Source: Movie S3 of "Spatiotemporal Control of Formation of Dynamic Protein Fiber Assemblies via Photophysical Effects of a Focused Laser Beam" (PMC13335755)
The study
The authors focus a continuous 1064 nm near-infrared laser on the air/solution interface of small droplets of purified porcine brain tubulin, with no cells, and test how optical forces and local heating affect the protein.

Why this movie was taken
It is the crossed Nicols (crossed polariser) recording for a 20 µM tubulin solution in water-based buffer with GTP, part of it Alexa 488-labelled, without kinesin or ATP. The laser (1 W) is focused at the top surface of the droplet; it is switched on at t = 0 s and off at t = 120 s. Single greyscale panel. This is not fluorescence: isotropic material looks dark, and optically anisotropic material can look bright, depending on its orientation relative to the polarisers. The printed clock appears to be min:s, from 00:11 to 04:12, about 4 s per frame; that its zero is laser onset is assumed. The laser focus is not marked and no scale bar is visible.

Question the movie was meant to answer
Does any optically anisotropic signal appear during or after irradiation, and if so, where, with what pattern, and how does it change over time?

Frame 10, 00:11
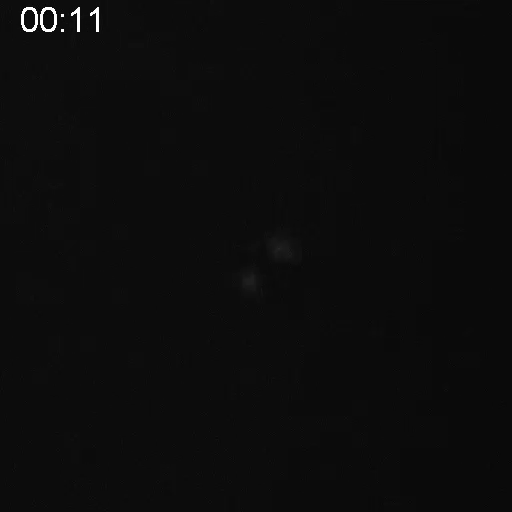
The system is purified brain tubulin in a droplet: αβ-heterodimers at 20 µM with GTP, but no cells, motors or ATP. GTP-bound dimers can join end to end into protofilaments, which associate laterally into microtubules. Assembly is favoured by warmth and by concentrations above a critical value; GTP hydrolysis in the lattice later makes microtubules prone to disassembly. A focused 1064 nm beam at the air/solution interface could pull protein together by optical force and also warm it, because water absorbs at this wavelength; strong heating could instead denature and aggregate tubulin. Crossed polarisers test whether the protein becomes ordered: dispersed dimers stay dark, whereas aligned filaments can transmit light.

For the 30 s before the clock's zero, and still at 00:01, the solution shows no anisotropic signal. Two faint patches first appear at 00:06, and by 00:11 they are clear, diagonally opposite each other across a darker gap, with a hint of a third. Tubulin is probably gathering and ordering around the focus, although the focus is unmarked. Their absence at 00:01 argues against laser light leaking through the polarisers. A companion fluorescence recording, probably of another droplet, already has a labelled spot at 00:01, so gathering may slightly precede detectable order. Paired lobes could reflect radial or tangential alignment, but strain in a dense assembly could look similar, and the signal does not by itself identify microtubules.

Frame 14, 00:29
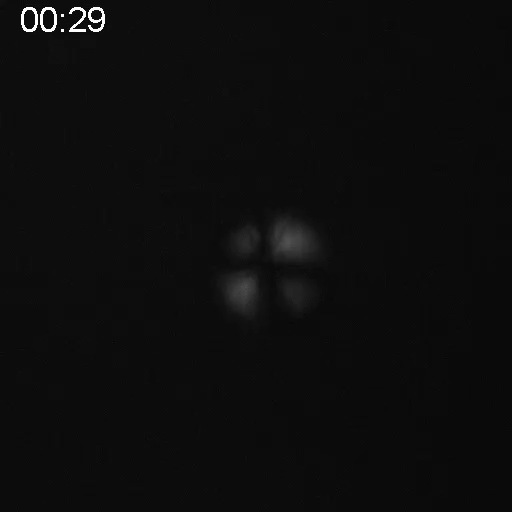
Tubulin around the presumed focus is building an assembly whose order is arranged about a common centre. By 00:15 the anisotropic signal has four lobes, and by 00:29 they form a clear Maltese cross, about 1.8 times as wide as at 00:11. The dark arms are expected where the local optic axis parallels either polariser, so the filaments or protein chains could run radially or circumferentially; the cross alone cannot say which. In other work, radially aligned microtubules in evaporating tubulin droplets gave the same kind of cross (PMC7147791).

All four lobes brighten and spread outward steadily around a nearly fixed centre, while the surrounding solution stays dark. This suggests that dimers keep arriving and adding ordered material, probably drawn in by optical force and flow and helped by warming. Such continuous growth makes constant laser leakage unlikely, but stress in a dense or partly denatured gel, or a curved surface, could also produce a cross. One diagonal pair remains brighter, from uneven order or imperfect polariser alignment.

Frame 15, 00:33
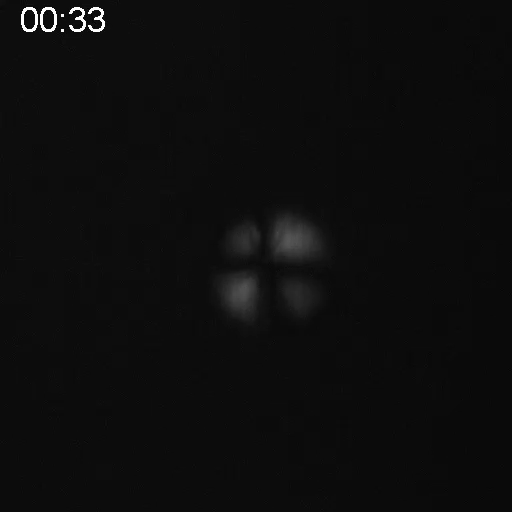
The tubulin assembly keeps growing outward without changing its internal arrangement. In these 4 s the cross widens by up to about a tenth, as the outer edges of the lobes creep into the dark solution. The lobe peaks also brighten by roughly 15 to 25 per cent, but the largest gain lies on the outer flank of each lobe and almost none near the crossing point, so this step adds more toward the rim than in the core.

The dark arms and their crossing point hold still, and a faint oblique line in the brightest lobe and a small curved feature in its dimmer neighbour stay in nearly the same places. Both point roughly toward the crossing point, as spokes would, which leans toward radial order without proving it. If they belong to the protein, the inner material is not being stirred or rapidly remodelled. It probably behaves like a cohesive gel or filament network that gains newly ordered protein at its margin, fed by dimers arriving from the solution. A thickening dome of strained aggregate could look the same.

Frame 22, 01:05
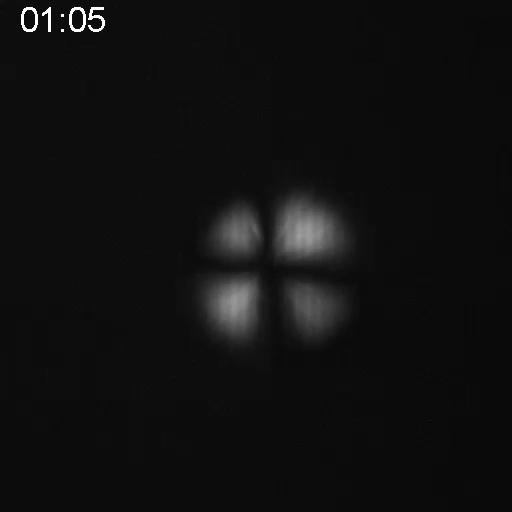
The tubulin assembly is both spreading and becoming more birefringent, still organised around one centre. From 00:33 to 01:05 the cross widens by about 1.4 times, roughly doubling its area. The lobe peaks about double in brightness too, so ordered material is gained across the lobes as well as at the rim. The increase is gradual and shows no plateau, which suggests that tubulin is still arriving, presumably under continued irradiation.

Greater thickness, denser packing or better alignment could each raise the interior signal. The small curved feature beside the centre stays almost in place while the margin advances. That favours new protein joining a cohesive core over the whole assembly stretching or being stirred.

The evenly spaced parallel stripes run the same way in all four lobes, so they are probably interference or a camera pattern, not microtubule bundles. Beneath them, fainter streaks fan out from the crossing point, so the order is more likely radial than circumferential. A companion transmission recording, probably of another droplet, shows such spokes plainly at this stage. Radial filaments are what a microtubule aster would give, but fibrous or strained aggregate remains possible.

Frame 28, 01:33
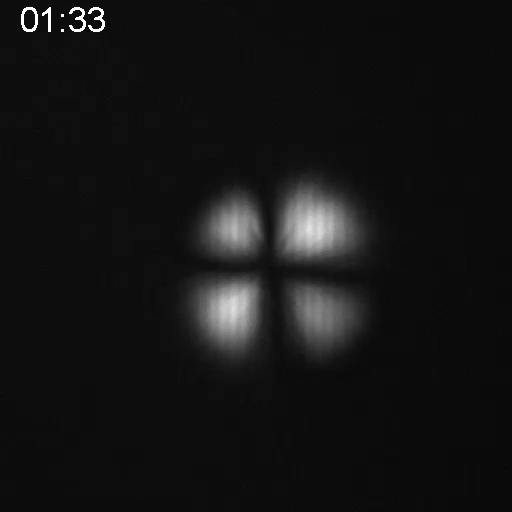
The tubulin assembly keeps accumulating birefringence and goes on gaining area at a nearly steady rate. By 01:33 the cross is about 1.15 times wider than at 01:05, roughly a third more area. The margin itself advances more slowly than in the preceding 32 s, but a larger circle needs more protein for each step outward, and the area added per second is almost unchanged. All four lobes brighten gradually, and because weak birefringence transmits light roughly as the square of retardance, the actual gain in order or thickness is probably smaller than the brightness suggests. Some apparent widening may also be the faint rim becoming detectable.

The slower margin therefore does not show that recruitment is failing. A radius that grows roughly as the square root of time would fit a steady supply of tubulin to an expanding sheet, or supply by diffusion, rather than a growth front limited only by how fast filaments lengthen. Protein is also probably thickening, compacting or aligning the existing material, since the interior keeps brightening.

The curved feature beside the centre still barely moves, supporting a cohesive core, and the dark arms keep their directions. The soft margin suits a dome thinning outward or poorer alignment there.

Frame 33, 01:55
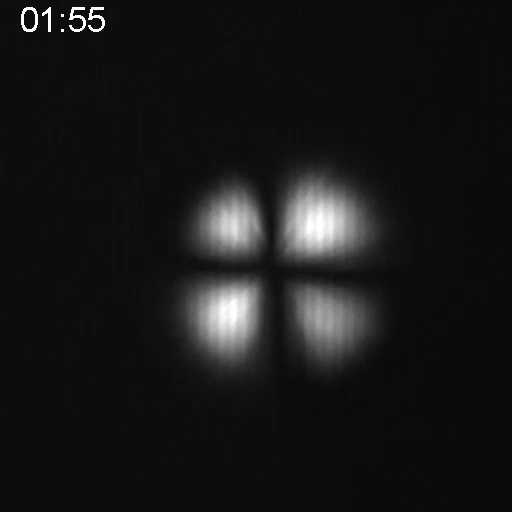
Just before the laser is due to switch off, the tubulin assembly is still gaining birefringence and has not reached a steady state. From 01:33 to 01:55 the cross widens by only about a tenth, close to its previous pace, while all four lobes brighten gradually. Tubulin is therefore probably still being recruited, with ordered material thickening, packing or aligning behind a slowly moving rim. The cores of the two brightest lobes are now nearly white, so detector saturation may begin to hide further gains there.

Signal is strongest partway out from the centre and fades toward both the rim and the crossing point. That fits order around a common axis: in-plane directions cancel or become undefined at the centre, whereas the rim is probably thinner or less aligned. The dark arms and the curved feature beside the centre hold their places, so the existing network is not visibly rearranging. Whether it persists without laser pulling and warming will show how stable this order is.

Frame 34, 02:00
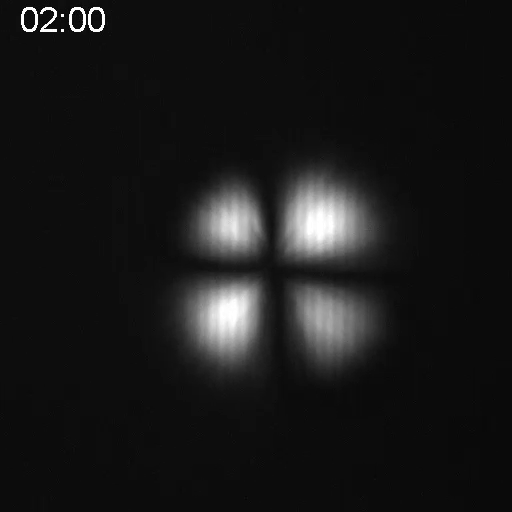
The tubulin assembly reaches the nominal laser switch-off intact and still gaining birefringence at its earlier pace. Over these 5 s the total transmitted light rises by about 8 per cent, as it did in each of the preceding few steps, and the cross widens by about 2 per cent. All four lobes gain, including the two dimmer ones that are not saturated, and the gain is largest on the outer half of each lobe and almost absent near the crossing point. Recruitment, packing or alignment therefore shows no sign of levelling off while the beam is on.

The dark arms, their crossing point and the fine features beside the centre stay put, so the material is not visibly relaxing or flowing. That does not yet show that the order survives on its own: this frame falls at the switch-off itself, so the beam may have been on for all or nearly all of the interval. It therefore serves best as the baseline for judging decay: water heated near a focus generally cools quickly, whereas filament disassembly or diffusion out of a gel should take longer.

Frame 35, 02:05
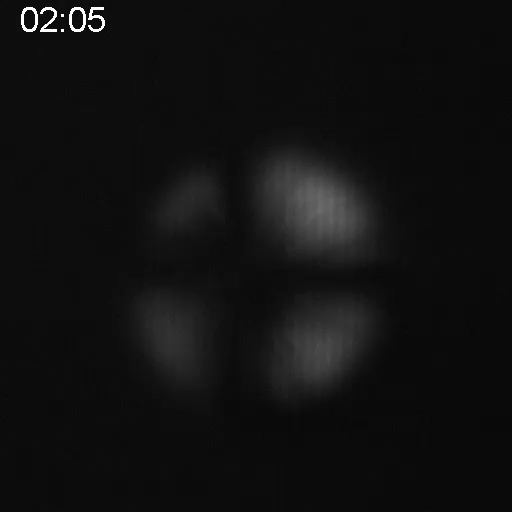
With the laser nominally off, the tubulin assembly abruptly changes posture and its transmitted light falls to a little over a third. Within 5 s all four lobes dim strongly and the middle becomes a broad dark zone, leaving weak signal in a ring. This is more than fading in place: signal appears beyond the old rim, mostly on one side, and the cross centre shifts that way. The lobes on the opposite side now stay brightest, replacing the earlier diagonal imbalance.

The dimming need not mean that order was lost. In a companion recording, probably of another droplet, fluorescence, which reports labelled protein more than its alignment, drops by a similar share at the same moment while the disc shifts and tips. The assembly therefore probably moves, tilts or leaves the focal plane as optical pressure and heat-driven flow stop. The companion disc keeps labelled protein in its middle, so the dark centre here may reflect orientation or defocus rather than a hole. Elastic recoil, or filament disassembly started by fast cooling, could add to the loss. The surviving cross shows that much of the order about a centre, probably radial, outlasts the beam at first, so the beam seems to have held the assembly in place.

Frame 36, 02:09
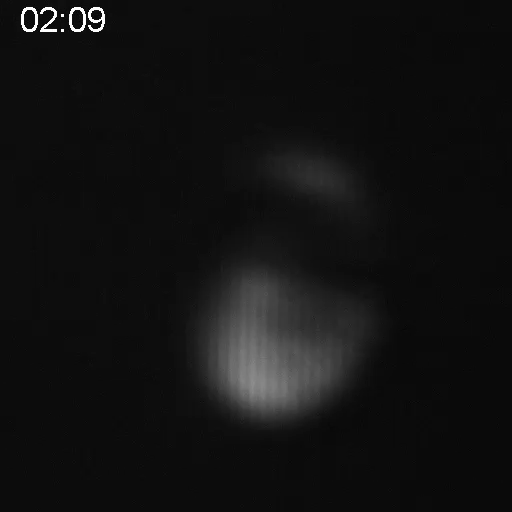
Released from the beam, the tubulin assembly loses its centred symmetry and is probably shifting, tilting or folding as a body. In 4 s the Maltese cross breaks up: the two lobes on one side disappear and a third shrinks to a faint outer arc. Meanwhile, a broad birefringent patch brighter than any lobe at 02:05 forms across one former dark arm, and the total transmitted light rises by about a quarter. Light passing where that arm lay means that differently oriented material now occupies the site, so the order is no longer simply arranged about the old centre.

A local gain this fast, without irradiation, is hard to explain by new assembly in a cooling solution. Existing ordered protein more likely moved, overlapped or turned relative to the polarisers, perhaps as the assembly came loose from the interface or residual flow and elastic recoil deformed it; defocus may contribute. A companion transmission recording, probably of another droplet, supports this: at the same time its spoked disc tips up as a sheet along one margin, with its spokes still visible.

Filament disassembly could still be under way, but this frame cannot isolate it.

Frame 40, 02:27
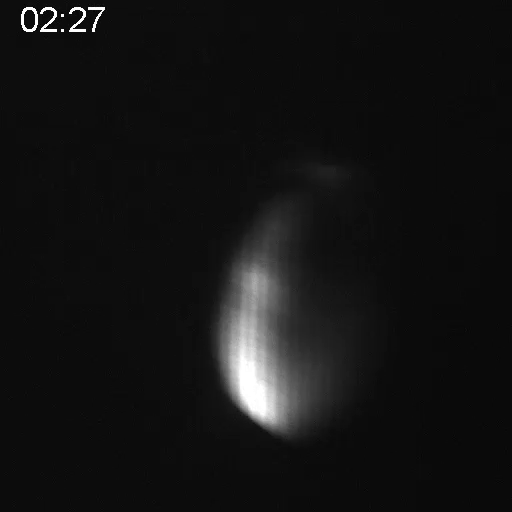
The released tubulin assembly keeps its order and probably goes on tilting or folding as a cohesive body. Over 18 s the broad birefringent patch narrows and lengthens into a crescent along one flank. The crescent brightens steadily to saturation at one end, while the other flank and the detached outer arc fade. Light crossing a tipped or folded sheet passes through more ordered protein, which would raise the signal without new assembly, and rotation relative to the polarisers would dim the opposite flank.

The crescent's outer margin also sharpens, most clearly in the last few seconds, so the assembly is probably moving into the focal plane, which itself concentrates the signal. Focus alone does not easily explain the asymmetric fading. Strong birefringence some 27 s after nominal switch-off argues against wholesale rapid disassembly, and the blur and dimming at 02:05–02:09 were probably partly defocus. Persistence fits either slowly disassembling microtubules or a strained aggregate; recoil or residual flow could drive the motion.

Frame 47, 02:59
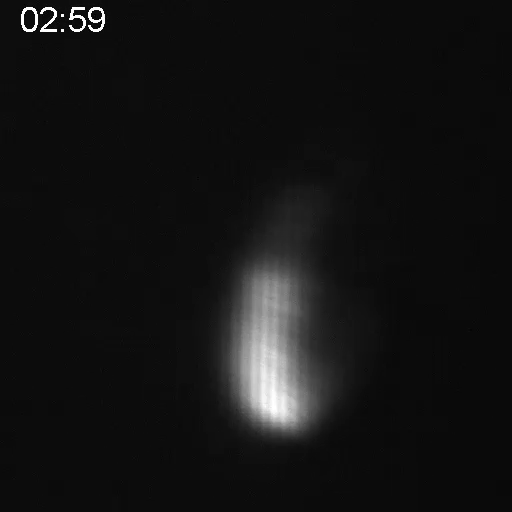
The tubulin assembly stays ordered about a minute after nominal switch-off, while its posture changes and then partly reverses. Until about 02:41 the crescent narrows and joins the formerly separate outer arc into one thin, continuous curve, as if a cohesive sheet or shell were turning more edge-on. By 02:50 it is shortening and thickening again, and between 02:50 and 02:59 it becomes a broader, blunt-ended patch with a soft margin, while the arc nearly vanishes and the far end of the crescent fades to a faint tail.

Tilting toward edge-on and then partly back fits best, probably driven by residual flow or the droplet surface. The margin sharpens, softens and sharpens again before softening for good after 02:50, so the assembly also moves through the focal plane.

The late loss of peak brightness is spreading rather than loss of order: the total transmitted light stays level, even rising slightly, while the saturated core shrinks. Gradual disassembly at the fading end remains possible, but wholesale dissolution does not fit. Persistence alone cannot separate microtubules from aggregate.

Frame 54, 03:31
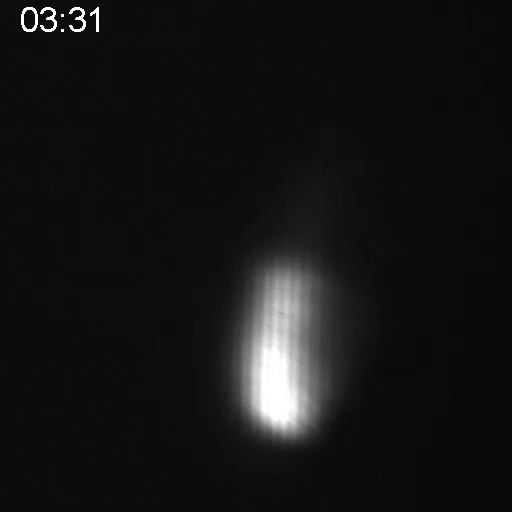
The released tubulin assembly now moves only slowly, and its main body transmits more light although the laser has nominally been off for about 90 s. From 02:59 to 03:31 the patch keeps roughly its length and place and the total light rises by about a fifth, as the end that was already brightest climbs steadily to saturation. Meanwhile the opposite half leans toward the formerly concave side, which partly fills in, so the long axis turns by about 7 degrees and the body straightens. The faint tail beyond it dims by at least a third but does not vanish.

The margin stays soft and the patch does not shrink, so refocusing alone explains the gain poorly. Slow turning relative to the polarisers, or tilting and folding that lengthens the light path through ordered protein, is more likely. Elastic compaction could contribute, whereas fresh assembly in cooled solution seems less likely.

Filament loss is therefore not visible in the main body. The tail may be disassembling or merely turning dark. Such durable order still fits either stable microtubules or aggregate.

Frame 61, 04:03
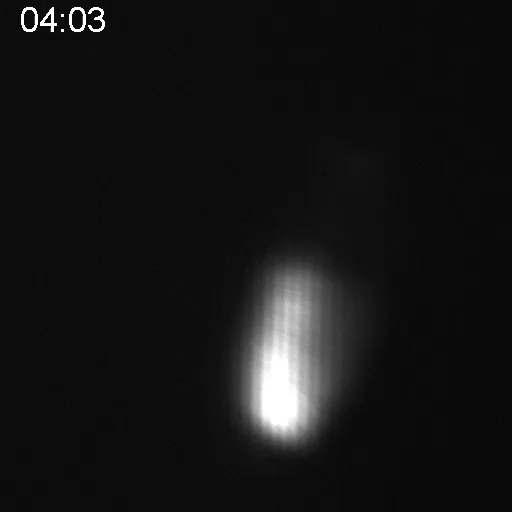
The released tubulin assembly remains ordered about two minutes after nominal switch-off and is now only creeping. From 03:31 to 04:03 its brightest end stays in place and saturated, while the other half leans slowly further toward the formerly concave side. A faint wedge along that flank gains signal as the leaning half dims slightly, and the faint tail thins to a trace shifted the same way. These paired gains and losses suggest a soft but cohesive body slowly pivoting, tilting or relaxing, rather than one dissolving evenly.

The fine parallel stripes keep their direction while the body leans, which strengthens the view that they are optical and not filament bundles.

Unstabilised microtubules often shorten within minutes once conditions stop favouring growth, so this persistence suggests that bundling, crowding or enough free GTP-tubulin protects them, or that the material is aggregated tubulin. Slow loss remains possible in the dimming half, and saturation would hide it at the bright end.

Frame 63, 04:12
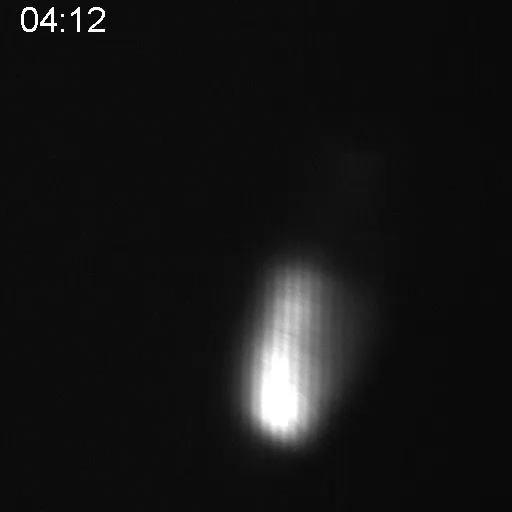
The tubulin assembly remains ordered at the end of the record, more than two minutes after nominal switch-off, and changes little over these 9 s. Its saturated end keeps its place and extent, while the other half leans very slightly further toward the formerly concave side, continuing the slow creep. The body neither shrinks nor dims evenly, and its total transmitted light is unchanged, so dissolution is not evident, though saturation could hide losses at the bright end.

Much of the order therefore outlasts the beam, whereas the centred arrangement does not. Optical force and heating were probably needed to gather tubulin and hold that symmetry, while contacts between filaments or aggregated protein keep the remnant together. Microtubules and aggregate remain unresolved; in other work, radially aligned microtubule assemblies lost their cross within 5 min on ice and regained it on warming (PMC7147791), so chilling the remnant would help separate them.

Faint fine streaks cross the body obliquely, at an angle to the optical stripes. They were not there before release and hold steady while the body creeps, so they probably belong to the protein, perhaps filament bundles in a folded sheet, which supports a cohesive assembly.

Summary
Purified tubulin, with no cells or motors, gathered into an ordered assembly, probably because the beam concentrated and warmed it at the droplet surface. GTP-tubulin can polymerise under such conditions, but heat can also aggregate it. The solution was dark for 30 s before the clock's zero and at 00:01. Weak anisotropy appeared in two small patches at 00:06, and by 00:29 they had become a four-lobed Maltese cross. Faint spokes in the lobes, plain in a companion transmission recording, favour radial over circumferential order. The cross gained area at a nearly steady rate and kept brightening until 02:00 with no plateau, suggesting continued recruitment, packing or alignment. By 02:05, just after nominal switch-off, the lobes dimmed and spread around a broad dark centre, and by 02:09 the cross had broken up while transmitted light rose again. The beam therefore probably held the assembly centred. The remnant formed a crescent by 02:27, narrowed, then became a blunt patch by 02:59. It later brightened at one end and slowly leaned until 04:12. Tilting, folding and focus probably shaped these changes more than new assembly or wholesale dissolution.

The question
Yes: anisotropic signal appears both during and after irradiation, and none is seen before it. It is local, presumably at the unmarked focus, while the surrounding solution stays dark. It starts as paired patches (first seen at 00:06), becomes a Maltese cross (00:29) and grows and brightens through 01:05 to 02:00. After nominal switch-off the cross dims and spreads (02:05), breaks up (02:09) and leaves a lopsided bright body that persists to the end (02:59, 04:12). The movie answers presence, onset, pattern and timing clearly. It answers only partly what the signal means: it favours radial order but cannot separate microtubules from strained or fibrous aggregate, and saturation and defocus prevent measuring loss.

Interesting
1. Order is detectable between 1 and 6 s after the clock's zero. Unseeded microtubule assembly usually has a lag, and radial microtubule crosses in warmed, evaporating tubulin droplets took about 10 min to appear (PMC7147791), so local concentration and warming may speed nucleation, or aggregation may come first. Companion fluorescence is already present at 00:01, hinting that gathering precedes order. I am confident in the timing, less so in the cause. Test: record both signals from one droplet, map temperature, and compare GDP-tubulin, colchicine and an unrelated protein.

2. The centred symmetry fails within seconds, but anisotropy lasts over two minutes. The beam may hold a soft, cohesive sheet that tips or folds when released, as companion recordings show. I am confident in the persistence and fairly confident in the tipping. Test: image in three dimensions with quantitative polarisation, then chill or dilute the remnant; most microtubules should dissolve and denatured aggregate should remain. Electron microscopy would show whether filaments are present.

3. The radius grows roughly as the square root of time, so area is added steadily. This suggests that tubulin supply, rather than filament elongation alone, sets the pace; confidence is moderate, because the edge is judged from birefringence. Test: vary tubulin concentration and laser power and see whether the area rate follows.

